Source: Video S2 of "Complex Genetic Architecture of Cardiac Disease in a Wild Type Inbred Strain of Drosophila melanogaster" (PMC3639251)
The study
The authors film the hearts of adult flies from WE70, a highly inbred line derived from a North Carolina peach orchard, and compare them with the laboratory wild type yw. They measure beat regularity and heart tube diameter, and use crosses and genome mapping to study the inheritance of these traits.

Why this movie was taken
It is an example of a WE70 heart at 1 week of age; Video S1 is the yw counterpart. The methods describe females, with head, thorax and internal abdominal organs removed, and the heart kept in oxygenated artificial haemolymph at 21–22°C. Single greyscale view with no fluorescent marker described; high-speed camera, 10× lens. Recordings were 30 s at 100–130 frames per second, and the caption calls this a 30 s video, but the file has only about 392 distinct frames, so its real frame interval is unsure. No clock or scale bar; orientation is not stated.

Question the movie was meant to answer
How does the heart of a 1-week-old WE70 fly beat, in rhythm and in tube diameter?

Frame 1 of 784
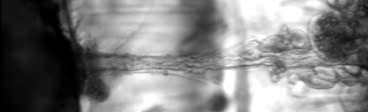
This is the adult fly's heart, an open-ended muscular tube running along the dorsal midline of the abdomen, here exposed from the inside. Its wall is a single layer of paired cardiomyocytes with mostly circular myofibrils, and in adults a sheet of longitudinal muscle lies along its ventral face; the fine lengthwise striations over the tube are probably those fibres. From other work, the beat is myogenic: pacemaker activity spreads between coupled cardiomyocytes, calcium enters and is released from the sarcoplasmic reticulum, and actomyosin narrows the lumen. Relaxation, aided by elastic recoil and suspensory attachments, refills the heart through valved ostia. With head and thorax removed, the central nervous system cannot set the rhythm, so irregular timing or altered diameter should mostly reflect the heart itself. The experiment asks how inbred WE70 hearts perform on both counts at one week.

At this moment the two walls lie close together, bounding a slender tube. The dark rounded bodies beside it are probably pericardial nephrocytes, and the swollen lobes farther along look like residual fat body. A fine strand leaving the wall may be an alary muscle fibre or a trachea. One frame cannot tell whether this narrowness is systole or a tube that is narrow even at rest.

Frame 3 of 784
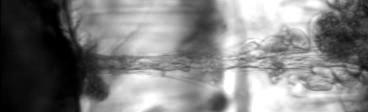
The two ends of the heart are doing opposite things. At the junction beside the fat lobes, the wall carrying the dark cell cluster, which was kinked inward, straightens and moves outward, so the tube widens there by about a third. The cluster and the lobes on its side slide toward the slender stretch. Circular myofibrils here are probably relaxing, with elastic recoil drawing the wall out.

At the far end, beside the dark rounded body, the tube instead narrows by about a fifth and the body is drawn slightly toward it, so that segment is probably contracting or emptying. In between, the lengthwise striations change from a fine mesh to coarser waves, so the wall is changing tension there too. Tissue away from the heart stays still, so this is local deformation and not drift.

One end opening while the other narrows would fit a contraction passing along the tube, though passive pulling between segments remains possible. One interval cannot show which end leads, and rhythm and resting diameter remain open.

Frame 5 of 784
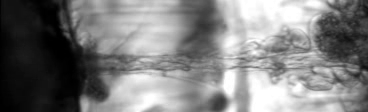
The end of the heart beside the dark rounded body is now the active part, while the wall and cells near the fat lobes, which moved in the previous interval, stay almost still. The far end widens again by nearly a fifth: the wall away from the dark body moves outward, and the dark body, drawn in before, slips back away from the tube. Part of the slender stretch next to it widens by about a tenth, and the inner striations spread and become easier to follow. The surrounding tissue does not move, so local deformation explains this better than drift.

The cardiomyocytes here are probably relaxing, with calcium returning to the sarcoplasmic reticulum, cross-bridges detaching and elastic recoil drawing the wall outward as haemolymph refills the lumen. A small rotation of the tube could look similar.

The lobe end had already opened before this end did, so the heart is not acting as one synchronous tube. A travelling wave, uncoordinated local activity and passive pulling all remain possible, and no complete beat has yet been seen.

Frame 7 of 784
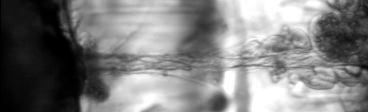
The segment beside the fat lobes is active again: the wall carrying the dark cell cluster moves inward, most strongly on the stretch leading toward the slender part of the heart. There the opposite wall shifts the same way but less, so the tube both narrows and is pulled sideways. The cluster travels with its wall and slides toward the fat-lobe end. The lobes on its own side travel about as far, while the lobe across the tube moves much less, so the pull is carried mainly along the contracting wall.

The circular myofibrils here are probably shortening, while longitudinal fibres or attachments add the lengthwise pull. Passive traction from a neighbouring contracting region could produce some of the same motion.

This wall earlier moved outward and then paused, so its inward return fits the start of a new contraction. The slender stretch still carries coarse waves and, if anything, keeps widening slightly, so it has not yet joined in. The lobe end therefore leads the slender stretch in this beat. Rhythm still cannot be judged.

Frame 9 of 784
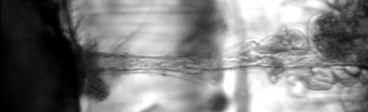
The contraction now reaches the slender stretch while the lobe end begins to let go. The middle of the slender stretch narrows by just under a tenth, and its coarse, wavy striations give way to a finer mesh between smoother walls. The wall bearing the dark cell cluster starts to settle outward. The cluster, the lobe across the tube and even the large dark tissue beyond are all drawn toward the slender stretch, reversing the cluster's slide toward the fat-lobe end.

This fits a brisk pull by the slender stretch as it shortens, with recoil of the relaxing lobe end adding to it. Longitudinal fibres probably contribute, because much of the movement is lengthwise.

At the same time the far end, beside the dark rounded body, widens by about a tenth. Haemolymph pushed ahead of the contraction could be distending it, although sideways tilting of the tube could contribute.

Contraction at the lobe end, then in the slender stretch, favours a wave passing along the heart over simultaneous systole. One sequence does not yet show a regular rhythm.

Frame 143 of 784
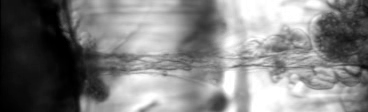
The heart is still beating with the same sequence and no lasting change in its wall or attachments. It is now at the start of a contraction, as in frame 7: the wall beside the dark cell cluster has moved inward and the cluster has shifted toward the fat lobes, but the slender stretch still carries its coarse, resting waves.

In the latest cycle, that lobe-end contraction comes first. The slender stretch then turns to fine mesh, pulling the cluster and lobes toward itself as the lobe end relaxes. Its waves are mostly back while the cluster and lobes are still returning, and the far end beside the dark rounded body is narrowest at that moment. The whole tube then rests before the next inward pull.

This order, lobe end, slender stretch, far end, supports a contraction wave running along the tube, though passive recoil with different stiffness at each end could add to the delays. Part of the slender stretch narrows by about a sixth within the beat, so circular shortening is real here, if small. One more cycle cannot establish regular timing.

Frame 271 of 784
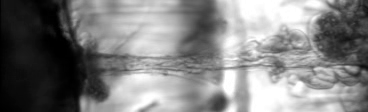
The heart is still cycling after many beats, with no lasting change in resting width or attachments. It is caught a little later in the beat than at frame 143: the wall beside the dark cell cluster is fully kinked inward and the slender stretch has already turned to fine mesh, so contraction overlaps in the two regions.

In the latest cycle, the junction begins narrow, then opens by about a third as its wall moves outward. Most of the slender stretch is still in its mesh state at that point, so it stays contracted after the junction relaxes, and the cluster and lobes are drawn toward it. The far end beside the dark rounded body drops to its narrowest in the same interval, about a fifth below its width one sample earlier. The coarse waves then return, and the heart rests before mesh and kink reappear.

Relaxation therefore also passes from the lobe end along the tube, as the contraction did. The slender stretch narrows only modestly, so most of the visible change is in its fibres and not its outline. The near-identical starting and ending shapes show that the beat's mechanics are repeatable; regular intervals are not yet shown, since the beats in between were not compared.

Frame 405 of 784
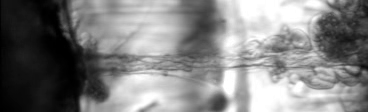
The heart keeps beating with the same mechanics, and neither its resting width nor its attachments have changed lastingly since frame 271. It is again caught at the start of a beat: the wall beside the dark cell cluster is already pulled inward and the cluster has slid toward the fat lobes, while the slender stretch still carries most of its coarse waves.

In the latest cycle, this lobe-end contraction comes first. The waves then flatten into fine mesh, and the cluster and the lobe opposite are pulled quickly toward the slender stretch; they return more slowly. This asymmetry fits a brisk active pull by the slender stretch, made easier as the lobe end relaxes, followed by elastic recoil. Longitudinal fibres are probably important, since displacement along the tube is larger than the narrowing.

The waves are mostly back while the lobe is still displaced, and the far end beside the dark rounded body is then narrowest. This is the same order as in the cycle before frame 143, so the sequence from lobe end to far end appears fixed from beat to beat. That strengthens the case for a travelling contraction, though so few samples per beat cannot resolve its speed.

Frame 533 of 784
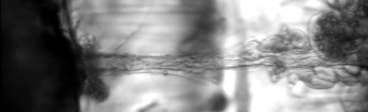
The heart is still working through the same sequence, and the width of its slender stretch and its attachments have not changed lastingly since frame 405. It is now in mid-contraction, with the wall beside the dark cell cluster kinked inward and the slender stretch in fine mesh.

In the latest cycle, that wall leaves its kink and flattens outward first, reopening the junction by about a third. Most of the slender stretch is still contracted at that moment, although coarser lines begin to return in part of it, and the cluster and nearby lobes are drawn toward it. The far end beside the dark rounded body narrows as this happens. Coarse waves then fill the slender stretch and persist as the lobes drift back, until mesh and kink return abruptly.

The heart thus spends about half of the cycle in the wavy, open state and only a brief part kinked, which fits the first as rest and the second as circular shortening. The shift toward the slender stretch coincides with junction opening and with continued slender contraction, so active pull and recoil probably both contribute. The small width changes mean that this tube moves little wall outward or inward per beat; regularity remains untested.

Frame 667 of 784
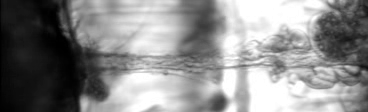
The heart is still beating through the same mechanical states. It starts and ends this cycle with the inward kink beside the dark cell cluster and the fine mesh in the slender stretch, matching frame 533. The wall's resting width and attachments show no lasting change, so its contractile behaviour appears preserved.

Within the cycle, the cluster and its wall spring outward early and the junction reopens by about a third, while the slender stretch stays in its mesh state and draws the lobes toward itself. The far end beside the dark rounded body narrows next. Coarse waves then spread through the slender stretch and persist as the lobes drift back, before mesh and kink return. Every cycle sampled so far relaxes in this order, favouring the wavy state as relaxation with slack longitudinal fibres, and the kink as circular shortening. Without a direct tension readout, that remains probable.

Radial movement in the slender stretch is small beside the rearrangement of its fibres. Similar beat shapes suggest consistent mechanics but do not by themselves establish regular intervals, because only a few distinct frames sample each beat.

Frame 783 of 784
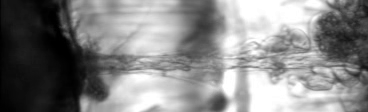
The heart is still beating at the end of the recording, and the last frame catches it early in its resting phase. The junction beside the dark cell cluster is open, its wall is straight, and the slender stretch carries coarse waves.

This cycle also begins open. The cluster's wall then kinks inward, narrowing the junction by about a fifth, as the slender stretch turns to fine mesh, probably through circular myofibril shortening. The wall flattens outward almost at once, but the slender stretch is still mostly contracted and pulls the cluster and lobes toward itself. The far end beside the dark rounded body shrinks by about a fifth at the same time. Only afterward do the coarse waves return and the lobes move back.

Relaxation thus again starts at the lobe end and passes along the tube, as in every cycle sampled earlier, although rotation could mimic part of the change in striations. The largest wall displacement is the kink at the junction, but the slender stretch and far end also narrow, each in turn. Contractile mechanics persist to the end. Abnormal narrowness would need comparison with yw.

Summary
The adult heart is a muscular tube whose beat starts in its own cardiomyocytes. Circular myofibrils narrow it, while longitudinal fibres and elastic attachments probably help reset its length and shape. This WE70 heart beat from frame 1 to 783, without visible arrest or lasting structural change.

Each beat runs along the tube in the same order. The wall beside the dark cell cluster kinks inward first, while the slender stretch still carries coarse waves (frames 7, 143 and 405). The slender stretch follows about a tenth of a cycle later, turning to fine mesh (frames 1, 271, 533 and 667 show both regions contracted). The junction then reopens and the slender stretch, still contracted, pulls the lobes toward itself (frames 9 and 781). The end beside the dark rounded body first widens, then narrows last, roughly 0.4 of a cycle after the lobe end (frame 3). The heart then rests with the junction open and coarse waves (frames 5 and 783). The kink lasts only about a third of the cycle, which fits contraction. One wave per beat, always in this direction, explains most of what the notes describe.

The heart made about 99 beats, one per eight file frames. If the file spans 30 s, that is about 3.3 beats per second.

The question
The movie answers this largely for rhythm. Successive contractions of the lobe end are four distinct frames apart in 93 of 97 intervals, three in three and five in one, with no pause, burst or fibrillation. Comparing where each beat falls between frames puts most intervals within about 5% of the mean. Finer jitter cannot be measured, and uncertain timing makes the rate provisional. The yw movie, with the same number of frames, holds about 54 beats, so this WE70 heart beats nearly twice as often if both files span the same time.

For diameter, the tube narrows with every beat, by about 12–16% in the slender stretch and about 23% at the far end, and the resting width does not drift. Without a scale bar these are relative. At one clear site the yw heart is more than twice as wide in the image and narrows by about 16%. If both were exported at the same magnification, this WE70 heart is narrow at rest but shortens by a similar fraction, so each beat moves its walls less. Different heart regions may have been compared, and one heart cannot represent a strain.

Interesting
1. The wave kept one direction, from the lobe end to the dark-body end, in the beats throughout the movie. In mosquitoes the heart alternates between forward and backward waves (PMC2944847), and no reversal occurs here. Confidence in the order is high, but lower that it is electrical conduction, since stiffness and haemolymph pushed ahead could delay the far end. Calcium imaging along the tube, with head and tail marked, would decide.

2. The side strand bows when the lobe end contracts and straightens when it lets go, even while most of the slender stretch is still contracted (frames 533 and 527). It is probably slackened as the heart slides toward the fat-lobe end. If it is an alary fibre, it would carry load at rest; adult alary muscles support the heart and probably help its lumen open (PMC10744189). It could instead be a trachea. Muscle staining and cutting the strand would test this.

3. Internal fibres rearrange strongly while the outline changes little (frames 533 and 783). The longitudinal layer may buckle when unloaded, or the tube may rotate. I am moderately confident of the mechanical change but not of its cause. Labelled actin and optical sectioning would separate these.

